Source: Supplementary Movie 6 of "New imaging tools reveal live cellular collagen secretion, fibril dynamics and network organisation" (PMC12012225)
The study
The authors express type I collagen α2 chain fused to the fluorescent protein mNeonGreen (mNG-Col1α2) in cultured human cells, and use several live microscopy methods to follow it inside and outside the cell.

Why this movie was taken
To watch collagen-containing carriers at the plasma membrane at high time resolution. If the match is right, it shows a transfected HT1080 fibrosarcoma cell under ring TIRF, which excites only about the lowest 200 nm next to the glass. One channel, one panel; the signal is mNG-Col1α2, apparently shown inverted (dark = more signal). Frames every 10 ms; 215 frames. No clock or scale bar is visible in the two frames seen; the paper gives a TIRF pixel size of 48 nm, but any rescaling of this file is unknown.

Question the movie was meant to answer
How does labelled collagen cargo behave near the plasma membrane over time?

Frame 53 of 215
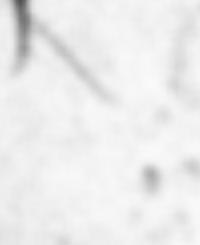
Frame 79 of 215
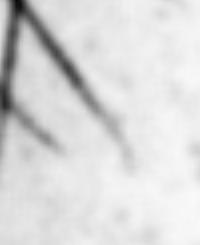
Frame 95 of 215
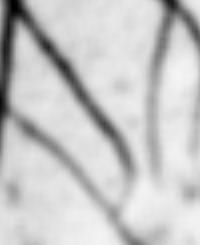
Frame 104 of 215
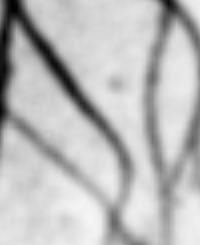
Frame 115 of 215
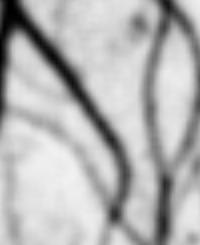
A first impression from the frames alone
Growth in tiers: a thin pioneer extends first and a stronger step follows, on two fibrils in the same mesh. Seen: the left arm has a strong segment with a blunt end and a faint extension beyond it (frames 62 and 68). The diagonal shows the same pattern later, with a strong segment ending in a step on a thin fibril (frames 74, 79 and 80) that reaches the old tip by about frame 87. The notes treat the diagonal front as the special event, but the left arm suggests a repeated rule. The left arm's strong tip stalls from about frame 44 to 60 while the diagonal tip advances beside it, so local soluble collagen supply alone does not set growth. Inference: tip extension and thickening may be separate processes with their own start signals, or each tier may be another fibril using the first as a track.

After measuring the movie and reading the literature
Collagen strands thicken in travelling steps
In one film of collagen strands forming under cultured cells, a faint strand grows out first and a brighter step later runs along it, as the source paper already reports; a neighbouring strand also brightened in a late step, but not in the order or frames first claimed.

Claim kept: of 3 fibrils measured in one field, 1 shows a clear travelling second step on a thin pioneer, and it is the one the paper reports. A second gains a late step whose travel is barely resolved; the third gains none. Neither independent movie measured repeats it cleanly. A repeated rule is not supported.

The file is not the TIRF secretion movie. Its field is that of Fig. 7A, so it is Supplementary Movie 14: collagen fibrils in Saos-2 culture, one frame per 5 min.

On the diagonal the first reader is right. A faint fibril grows out at about 0.10 um/min and holds a steady low signal. From frame 71 a stronger front runs down it at 0.11 um/min, adding about 100 display units to a base of about 35, and positions further on wait until it arrives. A smaller, less ordered rise follows at frames 96-104. The authors arrow, plot and colour-code these events in Fig. 7A-D and describe new fibrils extending along an existing one.

The left arm was misread at the frames cited. The strong, blunt segment came first. It stalled at y about 75 in frames 44-58 while the diagonal tip advanced beside it. A weaker extension then left its end in frames 59-66 at about 0.24 um/min. That is strong first, thin later. The boundary did not travel, and the arm around it brightened nearly in unison at frames 66-67.

The left arm does gain a later tier, outside this frame. Movie 15 is an overlapping crop of the same recording (r about 0.999). Stitched, they show the distal arm at about 62-79 units, rising by 74-102 at frames 80.0 to 82.0. One position is out of order, two frames give a poor speed, and the proximal arm shows no outward order. A control fibril for focus was planned but its readout was lost, so a focus contribution here is untested.

The best account of the diagonal is the authors' own, co-aligned growth along an existing fibril (about 70%). What is seen is a moving brightness step. That each tier is a separate fibril, and what starts it, is untested: one colour below the resolution limit cannot tell it from side growth spreading along one fibril. Electron microscopy of purified collagen already shows thin spurs from blunt ends, with side growth as well.

The stall beside a growing neighbour argues against one shared local supply setting both tips, but pauses are plotted in Fig. 6B and a tip leaving focus is not excluded. What remains new is the unreplicated history of one neighbouring fibril.

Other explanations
1. Lateral accretion on one fibril that spreads as a front: fits the directional step and cannot be separated in one colour; about 25% for the diagonal.
2. Uniform thickening, display or focus change: rejected for the diagonal, where half-rise shifts from 71 to 83 with position. Not excluded for the left arm's proximal part, which rises almost together at 66-67 and at 78-81; the planned control was not obtained.
3. Fork unzipping that moves signal from the shared stem to the diagonal: the fork does move up at frames 70-79 and may help near the fork; it cannot explain a front reaching y=139. Under 10% as the whole cause.
4. For the left arm's stall and fast extension: its end was out of the focal plane and then came into focus, or a ready-made fibril slid in. 0.24 um/min is about three SD above the paper's mean 0.10 (SD 0.045, n=15). Not excluded; about 25%.

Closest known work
Nearest: PMC12012225 (opened; the source): same movie, same diagonal event, same reading. Left as new: only the left arm's sequence, one fibril.
PMC2887488 (opened by keyword passages; Holmes 2010): purified collagen grows thin tip spurs from blunt ends of broken tendon fibrils, with lateral growth along the seed. Same: thin extension from a thicker blunt end, and tip and side growth both occurring. Differs: cell-free, electron microscopy and AFM, smoothly tapered tips rather than a live travelling step.
PMC6759523 (keyword search inside gave no match; not read through).
Silverman and colleagues (not opened; known only through the source's Discussion): short collagen filaments growing on the underside of corneal fibroblasts, slower.

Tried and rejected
Display scaling or uniform brightening as the cause of the diagonal step: rejected by position-dependent rise times. Left arm as the same pattern at frames 62-68: rejected, the strong part came first and the boundary did not travel. Left arm as having no second tier: rejected after stitching Movie 15 to the main movie. Equal-sized steps: rejected on the diagonal. Lower branch as a third example: rejected, it reached about 60-80 units as it grew and changed little after. A single front from the stem down the whole left arm: not supported (r=-0.68). Control-fibril readout in a check: output cut off, not usable. Literature searches for live tiered growth gave only the source paper.

